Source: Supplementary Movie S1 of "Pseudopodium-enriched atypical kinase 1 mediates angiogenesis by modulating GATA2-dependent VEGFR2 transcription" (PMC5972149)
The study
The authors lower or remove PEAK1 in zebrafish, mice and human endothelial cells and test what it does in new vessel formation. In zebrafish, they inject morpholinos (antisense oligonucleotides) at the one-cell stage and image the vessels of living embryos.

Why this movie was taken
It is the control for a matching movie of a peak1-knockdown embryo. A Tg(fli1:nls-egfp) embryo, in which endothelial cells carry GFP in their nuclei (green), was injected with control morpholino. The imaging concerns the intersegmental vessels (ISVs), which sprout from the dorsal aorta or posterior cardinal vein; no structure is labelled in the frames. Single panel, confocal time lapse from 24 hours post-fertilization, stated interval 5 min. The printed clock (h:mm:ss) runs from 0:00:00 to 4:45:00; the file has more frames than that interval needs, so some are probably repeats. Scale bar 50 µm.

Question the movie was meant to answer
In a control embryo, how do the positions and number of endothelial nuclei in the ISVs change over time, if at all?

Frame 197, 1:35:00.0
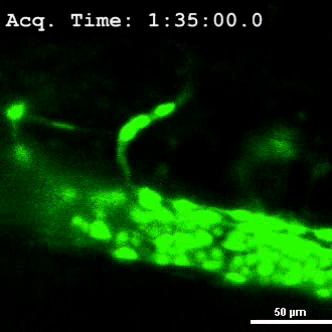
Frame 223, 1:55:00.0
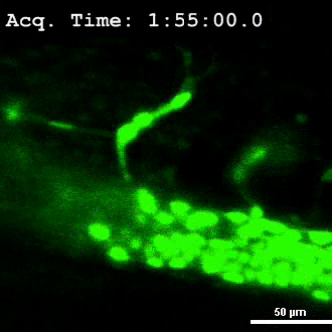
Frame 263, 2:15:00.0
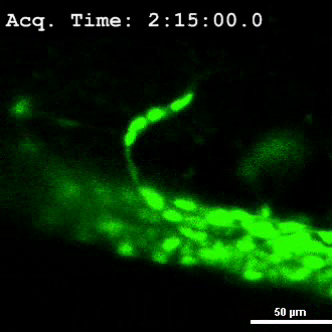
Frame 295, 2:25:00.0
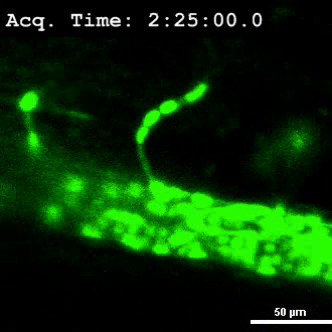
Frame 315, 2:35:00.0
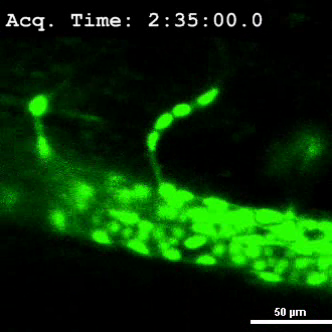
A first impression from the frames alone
The leader's forked front is in place before each sudden jump of its nucleus. Seen: thin forked processes are present at 1:45 and 2:45, and the nucleus then moves toward the fork by 1:55 and 2:55. The second jump widens the gap to the next nucleus from about 20 to 34 µm within 10 min, far above the leader's average rate. Between jumps the nucleus nearly stops. Inference: the front and nucleus of a tip cell are mechanically decoupled, with stored tension released in nuclear bursts. Front-led migration is known in general, but the step-like nuclear rhythm with about an hour between jumps is worth testing, and a knockdown could change the pauses rather than the speed.

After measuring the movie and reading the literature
A leading vessel nucleus catches its front up
In one growing fish vessel the leading cell's nucleus moved toward an already extended forked front in two uneven steps with a pause of about 50 minutes between them, but one cell with one pause is no rhythm and nothing in the movie tests tension.

A sprouting intersegmental vessel is led by a tip cell that reaches ahead with thin processes while its nucleus follows. The first reader saw the middle sprout's nucleus jump twice toward a fork already in place, and proposed a rhythm of stored and released tension. The rhythm and the tension cannot be tested here: there are two steps in one nucleus, one interval, no membrane or force marker, and one image per 10 min, not 5.

The uneven movement is real. From the leader to the rearmost nucleus, distance is steady near 23-26 µm to 1:45, 36 at 1:55, 47 at 2:45, 64 at 2:55 and 73 at 3:05, then flat. A separate landmark outside the vessel gives the same picture: 64 to 73 µm in step 1, 73-76 during the pause, 76 to 97 in step 2. Gap values in step 2 do not depend on threshold. Tilt is at most a minor part: one trailing gap stretches by 24%, the leader's gap by 74%.

The front was ahead each time. Between 2:45 and 2:55 the branch stays about 41 µm ahead of the next nucleus while the leader goes from about 21 to 5 µm behind it (points placed by hand). The nucleus then rests at a T-shaped tip, which I infer is the roof where the dorsal vessel forms.

The fork, however, is not timed to the jumps. Processes are faintly visible from about 1:05-1:15 and arms persist at 2:15-2:35. They look striking at 1:45 and 2:45 because focus changed.

Step 1 comes close to a likely division: GFP fills the strand behind the leader, and three nuclei become four by 2:15. That does not explain the step away, because the leader moved while both trailing nuclei stayed.

The pattern is in 1 of 3 sprouts of this movie and 0 in the knockdown movie, a poor test. The source paper uses the movie for migration and cell number only. The nearest work measured front and nuclear displacement separately in these cells; tip divisions and the dorsal run are described; nuclear saltation is known in confined tumour cells. I judge it ordinary front-led migration seen in one uneven cell, with about a one in six chance of a true saltatory nucleus.

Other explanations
1. Saltatory movement of the tip nucleus toward a waiting front, as a property of the cell: about 17%. For: 2 steps and 1 pause, confirmed in two reference frames. Against: 1 nucleus; 0 of 2 other S1 sprouts and 0 in S2; step 1 near a likely division; no third step. Its tension-release version is untested.
2. Step 1 is wholly daughter separation of a dividing tip cell: about 10%; division contributes to step 1 in some way: about 50%. For: strand at 1:55-2:05, new nucleus by 2:15 near the strand, leader-next gap back from 24.1 to 17.6 µm. Against: at 1:55 the leader advanced with both trailing nuclei unmoved; no diffuse leader caught. Nuclei are saturated and touching, so which cell divides cannot be told.
3. Tilt or refocus makes both steps: about 3%. Against: the optical change at 1:35-1:45 does not move the leader (63.2 to 64.2 µm) and step 1 follows it; step 2 far exceeds any stretch. In its favour: trailing gaps at 2:45-2:55 change by +2.8 (+24%) and -0.9 µm, and the right sprout's gap by +3.0 µm, so some distortion is possible; +24% would take 19.6 only to 24.3, not 34.1 µm. Refocus does explain the fork's brightening and leaves the branch advance at 2:35-2:45 (about 30 to 41 µm ahead of the next nucleus) uncertain.
4. Chance unevenness in one cell, no special cause: not separable from the best explanation and included in it.

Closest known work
Nearest: PMC11841990 (opened in passages). Zebrafish ISV tip cells; leading-edge displacement and tip-nucleus displacement measured separately at 21-30 hpf. Same cell, stage and quantities. I found no statement on steps, pauses or front-nucleus lag, but did not view its plots. What would be left as new is only the two-step timing in one cell.
PMC4325377 (opened in passages): Tg(fli1:nEGFP) ISVs; tip cells reach the horizontal myoseptum, most divide two or three times, then move dorsally to form the DLAV; control speed 0.188 µm/min. Same reporter, divisions and dorsal run; no stepwise analysis in the passages read.
PMC6627020 (opened in passages): HT1080 cells in confinement; nuclear recoil, speed peaks 0.87 against 0.15 µm/min. Same idea of stored energy and nuclear bursts; tumour cells in vitro.
PMC6594931 (opened in passages): aortic explant nuclei; uneven movement, U-turns, overtaking; different system.
Abstract only: PMC10059686 (SUN1 in sprouting), PMC3062553 (neuronal soma translocation).

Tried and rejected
Fixed-threshold blobs merged touching nuclei; seeded watershed used instead. Automatic tracking of the S1 left sprout failed (all 0.0) and was replaced by local centroids. The middle pair is mis-split at 3:35 and 3:45, so only leader-rearmost distances are used there. My first view that refocusing might explain step 1 was dropped after the landmark test. Landmark contrast is low at 2:15-2:35 (39-60 against 90-136 elsewhere), so the pause is less exact there; leader-rearmost distance creeps up by 11 µm from 1:55 to 2:45 partly because the rear nucleus changes (a fourth appears). S2 sprouts change slowly (73.2-80.4 µm between two leaders) but are no clean control. An hourly rhythm was rejected for want of intervals. Ten searches, of openly licensed titles and abstracts only, found no paper on nuclear bursts in ISV tip cells.

